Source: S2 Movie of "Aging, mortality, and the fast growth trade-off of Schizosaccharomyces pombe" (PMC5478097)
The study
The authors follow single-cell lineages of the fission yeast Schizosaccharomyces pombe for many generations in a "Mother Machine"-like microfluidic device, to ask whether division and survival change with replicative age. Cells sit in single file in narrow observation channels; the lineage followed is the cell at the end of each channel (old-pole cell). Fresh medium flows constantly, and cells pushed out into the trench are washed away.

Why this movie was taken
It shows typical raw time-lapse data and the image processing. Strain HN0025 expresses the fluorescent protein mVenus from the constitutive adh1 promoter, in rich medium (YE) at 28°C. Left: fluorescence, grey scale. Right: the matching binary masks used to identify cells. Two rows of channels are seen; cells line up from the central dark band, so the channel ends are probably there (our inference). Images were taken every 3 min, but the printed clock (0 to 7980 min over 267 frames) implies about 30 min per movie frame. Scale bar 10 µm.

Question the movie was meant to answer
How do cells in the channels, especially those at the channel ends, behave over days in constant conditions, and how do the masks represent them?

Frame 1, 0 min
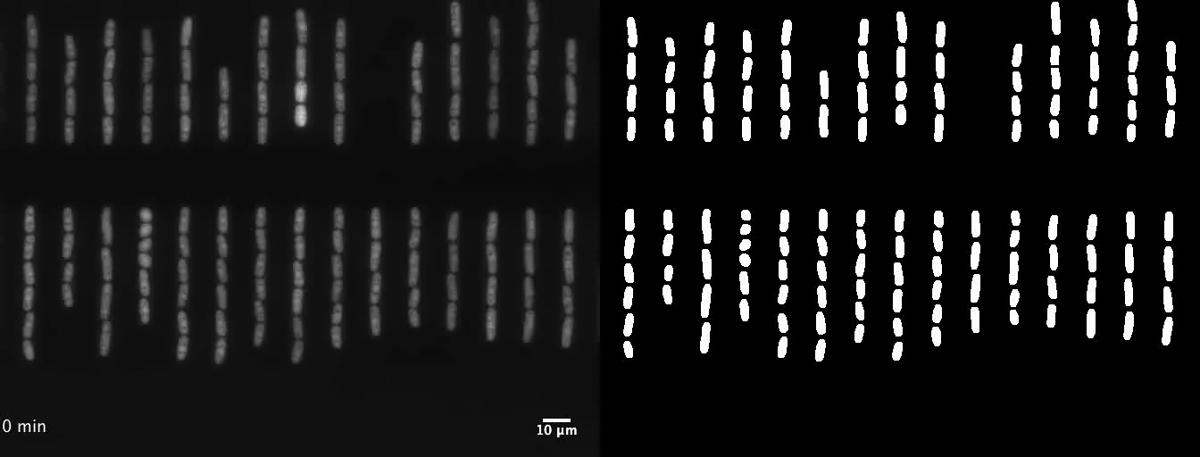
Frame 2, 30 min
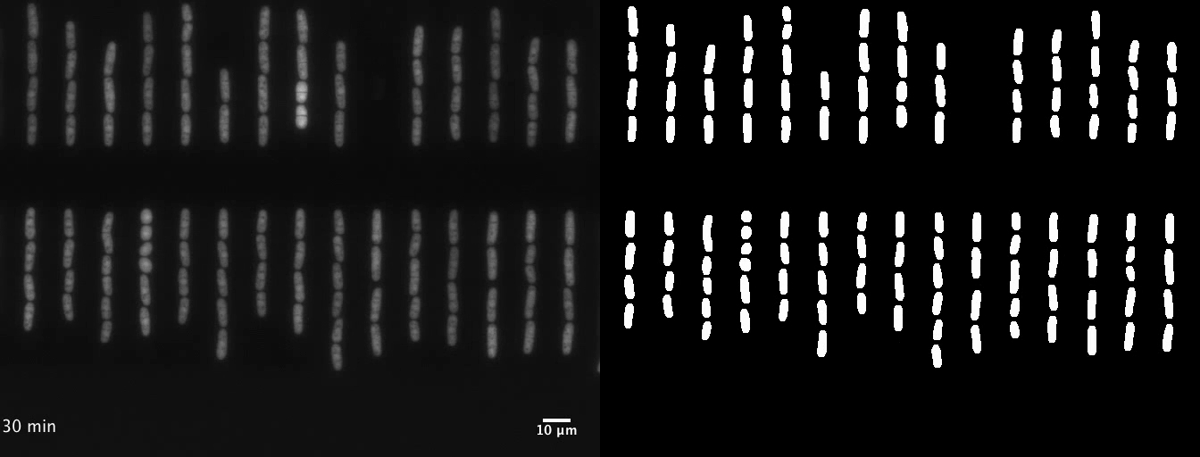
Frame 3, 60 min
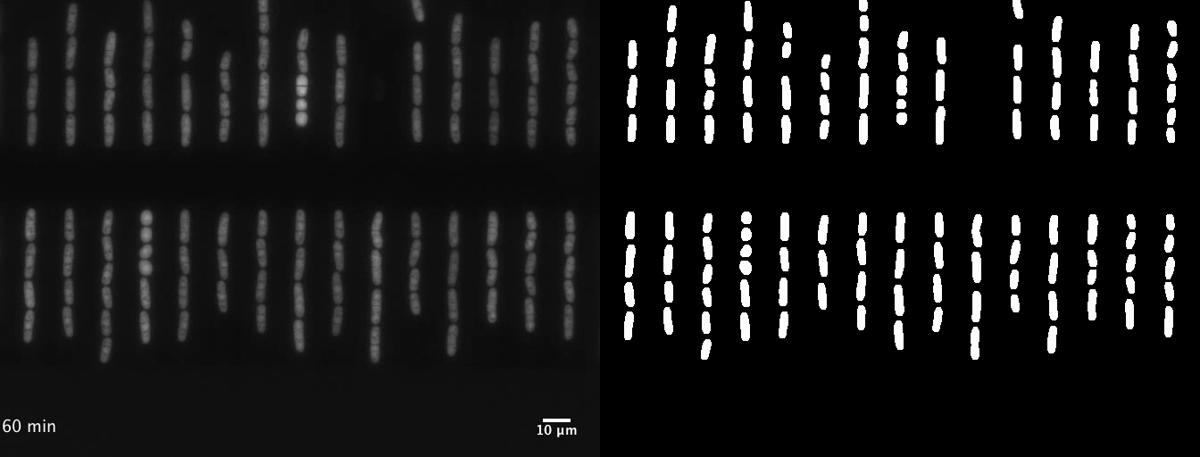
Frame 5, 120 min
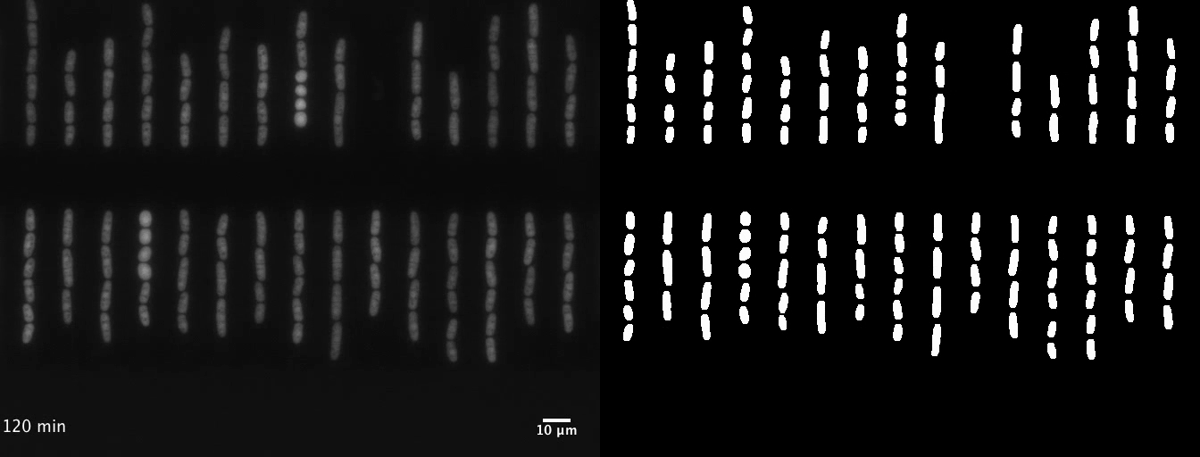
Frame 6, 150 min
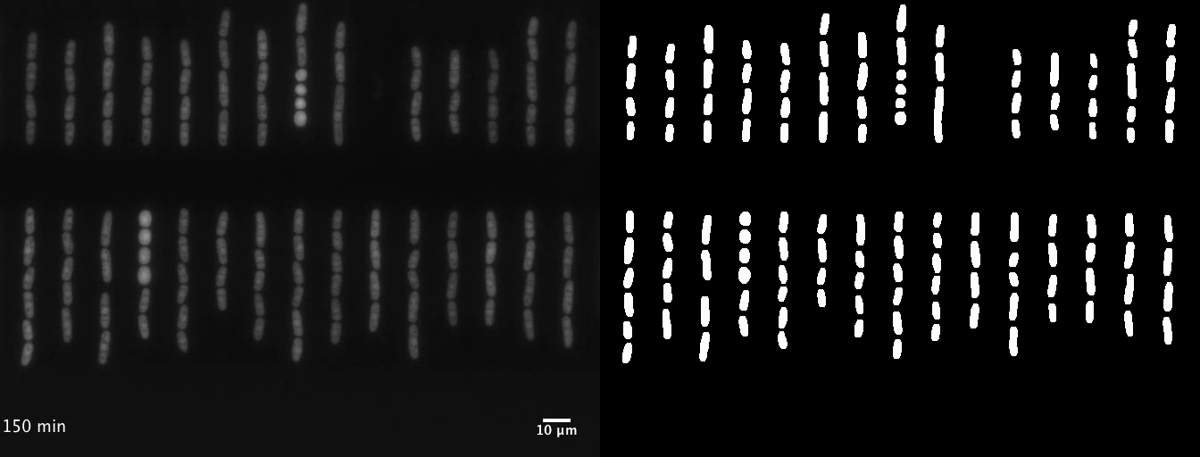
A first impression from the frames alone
Failures cluster around the field centre and face each other across the central band. The notes mention two neighbouring pairs. The pairs also face each other. The swollen upper file is channel 8, the 26 µm upper rod is channel 9, and the empty upper channel is 10. The club-shaped file is lower channel 10 and the late failing file beside it is lower channel 9. Four of six failures plus the empty channel therefore lie within three adjacent columns, although they began at about 0, 240, 3750 and 7470 min. The two rows probably share no fluid path at their closed ends, so leaked products explain the pairing poorly. A persistent local cause fits better: stronger excitation at the centre of the light beam (phototoxicity), or a local device defect. With so few events chance remains possible, and lower channels 4 and 15 failed elsewhere.

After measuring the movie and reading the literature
Clustered yeast deaths look like chance
Four of the six channels whose yeast died in this view lie just right of its middle, but the same zone in three other views lost 6 of 15 channels against 21 of 63 elsewhere, so chance is the best explanation, though a fault in this one spot is untested.

In this device fission yeast die now and then, usually a whole file at once. The first reader saw deaths near the middle of the field, partly facing each other across the central wall, and suggested a persistent local cause such as stronger light.

The layout is real but overstated. Six of 29 complete channels fail, four of them in columns 8-10. Only column 9 fails on both sides. Upper 10, called never filled, holds a faint ghost. A clipped edge channel fails beside lower 15, so neighbouring failures also occur at the edge.

Within this field the evidence is mixed. Some three-column window holds four or more of six failures in 8% of shuffles, and facing pairs are unremarkable (p = 0.46). But counting upper 10 as a death lowers the window test to p = 0.0099. At the authors' death rate, only 2 of the 24 channels outside columns 8-10 died where about 9.5 were expected, and 4 of 5 inside. The field is therefore uneven, chiefly because too few die elsewhere. Both zone and movie were selected, which makes such values look stronger than they are.

The useful test is other fields. Applying the zone found here to S4, S5 and Fig 2A gives 6 of 15 channels failing inside and 21 of 63 outside (p = 0.42). Centre distance, adjacent pairs and facing pairs also match chance over those 27 failures, with about 76% power for a threefold hot spot. Fig 2A alone leans the same way as this field (2 of 6 against 3 of 24), without significance.

Light is not a good cause. S1 fluorescein is 5-10% brighter centrally, and upper-row healthy cells here may brighten by about 12%, but the lower row does not. The paper found a 20% higher death rate with fluorescence than with bright field alone, so a tenth more light should add only about 2%, if linear (inference). Spread between neighbours fits poorly: lower 10 and lower 9 fail about 64 h apart.

What is seen is the position and time of six failures. Cause is untested. A recurring central effect is unlikely in the three fields counted, which differ in strain, temperature or colour; a fault in this one stretch of device is not excluded, because there is no bright-field image and no second field from the same experiment. The source paper already states that deaths occur at every imaged position and are not local; it shows no within-field map in the figures opened. Chance is the best reading, at about 78%.

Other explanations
1. Fault or debris in this stretch of device (about 11%). For: ghost in U10, U8 and U9 stopped early, uneven deaths in S2. Against: L10 divided normally for about 62 h and L9 for about 127 h first; U7, U11, L8 and L11 stayed healthy; no defect visible. Untested: no bright field.
2. Central phototoxicity (about 6%). For: the paper measures a 20% higher death rate with fluorescence than bright field alone; S1 fluorescein is about 5% (lower trench) and 10% (upper) brighter at centre than edge; healthy upper-row cells in S2 are brighter toward the centre by about 12% (bootstrap 95% interval 0 to 29%). Against: the lower row, where L9 and L10 failed, shows no such rise (centre about 3% dimmer, interval -3 to +9%); the S2 trench background has no central peak; the brightest upper channels, U11 and U7, survived; about 10% more light should add only about 2% to the death rate if linear (inference); 3 other fields show no central excess. Light dose itself was not measured.
3. Spread from a dying neighbour (about 5%). For: U8 and U9 failed hours apart. Against: L10 and L9 failed about 64 h apart; L3, L5, L11 and U7 healthy beside failed files; adjacent pairs at chance in the other 3 fields, 10 vs 9.65; medium exchanges within 5 min; neighbours survive in S3.

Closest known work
Nearest: PMC5478097 (source, opened): same movie and deaths, the statement that they are not local, and the photodamage control. Left over: a within-field map, which here finds no reproducible effect, so nothing new is claimed. PMC5332158 (Spivey 2017, opened by keyword passages): fission yeast in a similar device, deaths without ageing; no map of death by place in the passages read. PMC7718758 (Schmidt 2020, opened by keyword passages): light harm in budding and fission yeast follows cumulative dose with a no-effect threshold; growth rate, not death by position. PMC5597794 (source authors' commentary, opened by keyword passages): constant death rates. PMC5951408: abstract opening only, device protocol.

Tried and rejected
No repeated frames. Permutation tests for adjacency, facing pairs, any 3-column window and horizontal centre distance. U10 counted as failed: S2 stronger (p = 0.0099 window, 0.046 distance), pooled over 4 fields still p = 0.27. Pre-set zone in the other fields: 6 of 15 vs 21 of 63. Strict scoring. Light profile from trench, cells and S1. Limits: unblinded scoring by eye; Fig 2A read from the authors' arrows; only horizontal position tested, not full radial distance; cell brightness mixes light with expression and focus; S1 colour and settings may differ from S2.

